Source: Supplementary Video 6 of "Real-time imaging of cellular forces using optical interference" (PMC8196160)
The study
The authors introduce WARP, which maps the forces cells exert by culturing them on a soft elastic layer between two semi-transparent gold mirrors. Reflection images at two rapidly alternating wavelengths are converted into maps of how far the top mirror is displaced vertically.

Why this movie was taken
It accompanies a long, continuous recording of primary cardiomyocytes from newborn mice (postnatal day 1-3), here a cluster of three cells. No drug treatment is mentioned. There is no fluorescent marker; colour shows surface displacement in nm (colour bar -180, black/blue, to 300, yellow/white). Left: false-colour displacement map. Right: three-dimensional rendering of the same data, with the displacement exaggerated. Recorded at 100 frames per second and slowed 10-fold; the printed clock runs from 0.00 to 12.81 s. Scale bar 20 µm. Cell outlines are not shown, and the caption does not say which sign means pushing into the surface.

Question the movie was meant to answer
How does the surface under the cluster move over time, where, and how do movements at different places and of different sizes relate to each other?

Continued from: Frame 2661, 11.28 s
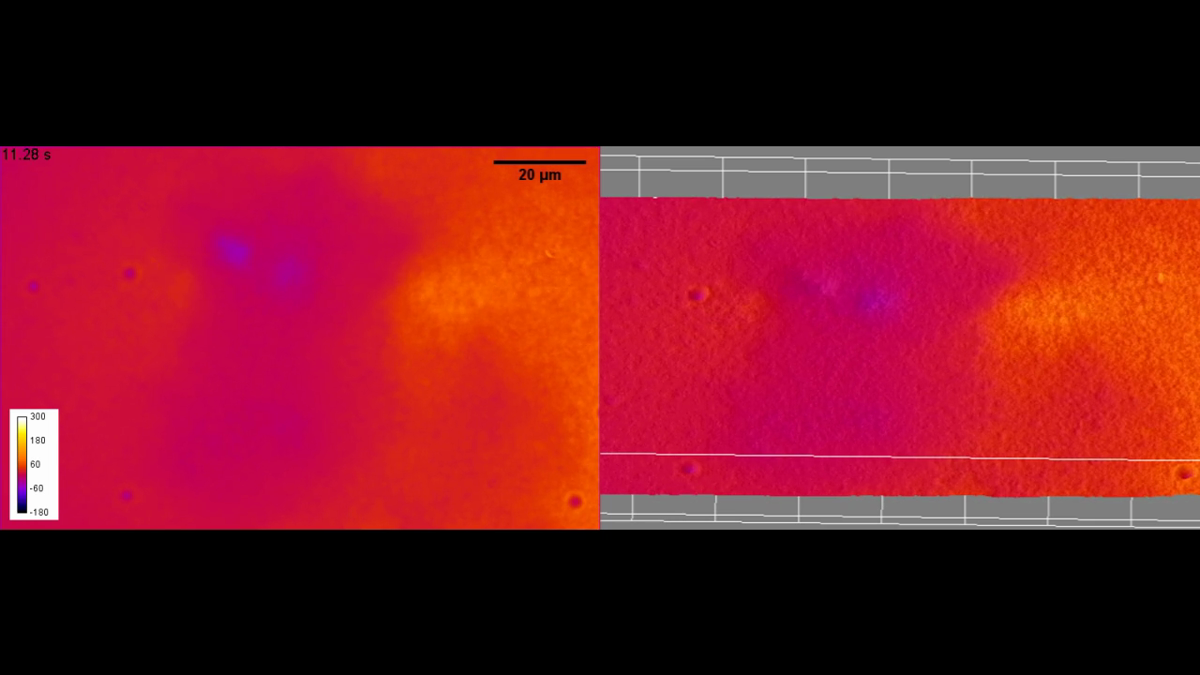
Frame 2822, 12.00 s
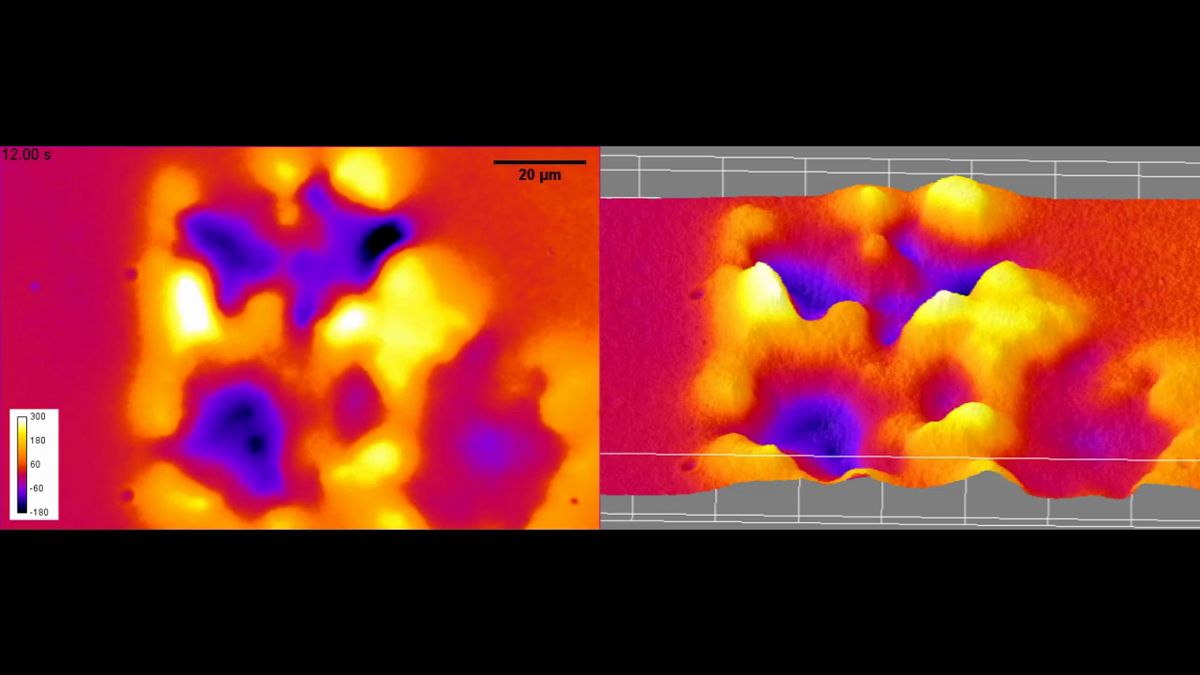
The cluster contracts fully twice here, and the weak local pull at 11.28 s was the start of the first beat: within about 35 ms the arm opposite the usual tip is much deeper and all regions begin to load. The beat peaks at about 11.38 s, 1.3 s after the last, and another is under way at 12.00 s, only about 0.6 s later. This shortening argues against my idea of a steadily slowing pacemaker; irregular spontaneous firing fits better. Before the second beat, the early arm is still slack at 11.93 s, and by 11.96 s it loads together with the usual tip and the basin below. Any local lead was therefore briefer than about 30 ms or absent.

The two contractions are caught at different phases. At 12.00 s, still rising, sharp highs crowd the adhesions, the star's arms outrun its centre and the third basin is shallow. At 11.42 s, just past the peak, the star's centre and third basin are deeper, while several highs around the lower basins are smaller. This again suggests that adhesions load early, then unload before the cell bodies stop pressing. From 11.53 to 11.86 s the familiar smooth dips and rise fade, quickly then slowly.

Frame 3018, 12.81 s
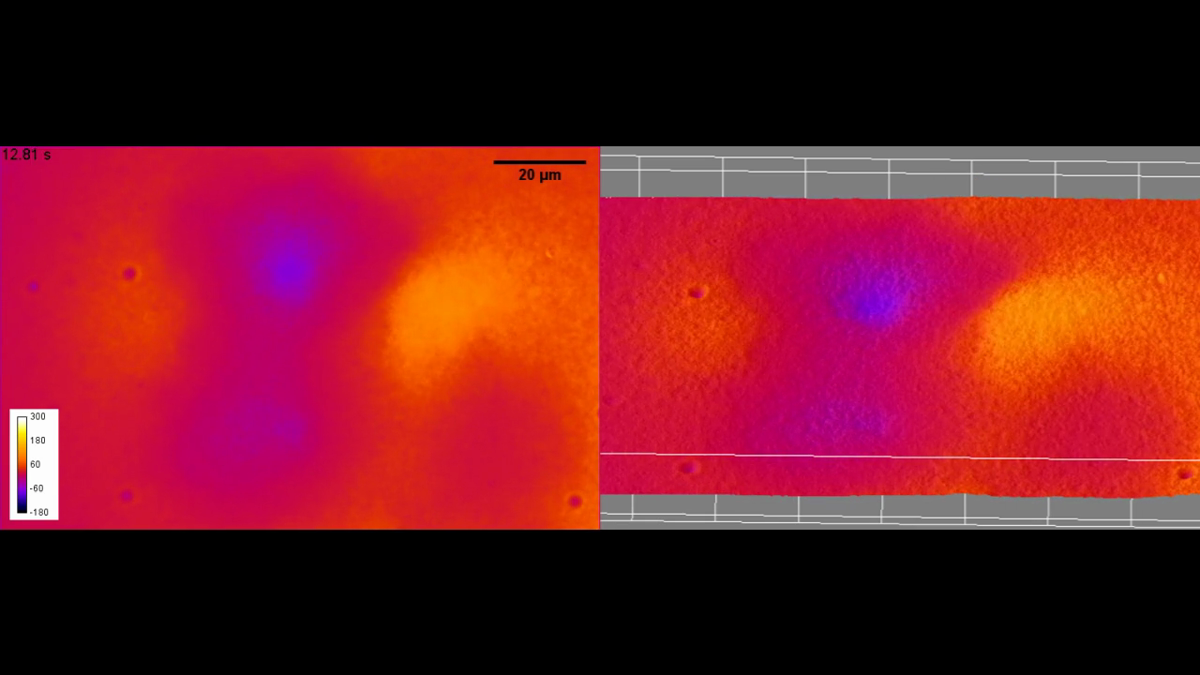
The cluster completes the beat at 12.00 s, contracts again by 12.55 s and is relaxing once more. With strong contractions about 0.6 s apart after a 1.3 s pause, irregular spontaneous firing remains the best fit.

The star's cell again contracts locally before this beat. The arm opposite the usual tip is slack at 12.40 s, presses down about 60 nm at 12.44-12.47 s with little response at the edge, and lets go by 12.51 s, when the upper arm dips instead. The whole cluster loads within the next 40 ms. Local pulling therefore precedes the beat, but it moves between sites rather than growing steadily from one.

At 12.55 s the cells reproduce almost every outline of 12.00 s with lower highs and shallower basins, because this frame is slightly earlier in its beat: by about 12.60 s the lows and highs are as large as at the previous peak. Successive beats are thus nearly equal in size.

Both beats relax in the familiar order: the star stays angular at 12.14 and 12.68 s while the lower basins are already round, supporting slower tension decay in its cell. By 12.81 s the central dip and broad rise closely match 12.27 s, so recovery is also repeatable.

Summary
Three heart cells, probably electrically coupled, repeatedly pull on a soft layer through stable adhesions. In cardiomyocytes generally, action potentials release calcium and drive myosin; here only the resulting force is seen. After the opening beat, which is already relaxing, 17 full beats peak near 0.31, 0.58, 0.92, 1.39, 1.77, 2.24, 3.23, 4.01, 4.93, 5.64, 6.28, 7.40, 8.63, 10.09, 11.38, 12.02 and 12.60 s. Intervals are 0.3-0.5 s up to 2.24 s, lengthen to nearly 1.5 s by 10.09 s, then shorten to about 0.6 s. The file runs on to about 20.4 s, where they shorten further to 0.3 s and lengthen again to 1.3 s, so the rate drifts up and down. Spontaneous cultures of heart cells are known to vary their rate (PMC9541716). All three regions take part in every beat, with the same jagged lows and steep highs. Sharp deformation fades first; smooth dips and a broad rise then decay over several tenths of a second. At the shortest intervals the star's centre has not recovered before the next beat (about 80-110 nm down), whereas after pauses above 1.2 s it is within about 20 nm of zero, so much of this remainder is slow recovery and only part is steady tension.

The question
The surface moves in brief, nearly equal beats, about 0.14-0.16 s wide at half height at the usual tip. Lows probably lie beneath cell bodies and highs at their edges: the paper's single-cell movie with brightfield shows that arrangement. The regions activate within tens of milliseconds; the third basin rises about 14 ms after the star. They relax in a fixed order in every beat: highs around the lower basins lose half their height about 55-60 ms before the star's lows, the third basin about 30 ms and the basin below about 10 ms before. So opposite displacements grow together but do not fall together (6.25-6.29 and 10.10-10.13 s). Small movements affect one part of one cell, with a paired high about 13 µm away when clear (3.13, 7.31, 10.40 s). Frames about 34 ms apart, a clipped colour scale and missing outlines limit exact delays, peak sizes and cell identity.

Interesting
1. Parts of cells contract alone between beats, in the star's arms and the basin below. The arm opposite the usual tip produces edge highs of about 100 nm or more just before several beats (3.13, 3.91, 4.82, 6.18, 10.03 s), but 60 nm or less in pulls that stay confined (6.73, 7.82, 10.40 s). The larger ones may trigger beats, or already be their first force. The cause could be confined calcium release, or sarcomere oscillation, which can occur at constant calcium in stripped heart cells (PMC7687892). The local contractions are certain, their cause is not. Calcium imaging with WARP and ryanodine-receptor block would test this.

2. The star region relaxes last in all 17 beats. Its calcium removal may be slower, or its myofibrils may release more slowly. I am fairly sure of the order, not the cause. Per-cell calcium recording and partial SERCA inhibition, with cell outlines, could separate these.

3. The first site to contract changes with the rhythm. At short intervals it is often the basin below (0.20, 0.82, 2.14 s; later 14.84 and 15.15 s) or the star's upper arm (1.66 s). After intervals of about 0.65 s or more, the arm opposite the usual tip contracts first or shortly before the beat in nine of ten beats up to 12.81 s; the beat at 12.00 s shows no lead. Competing pacemaker sites in two cells would fit, as would different mechanical delays. Confidence is moderate. Voltage imaging with pacing from different sides would show whether the lead follows the excitation site.

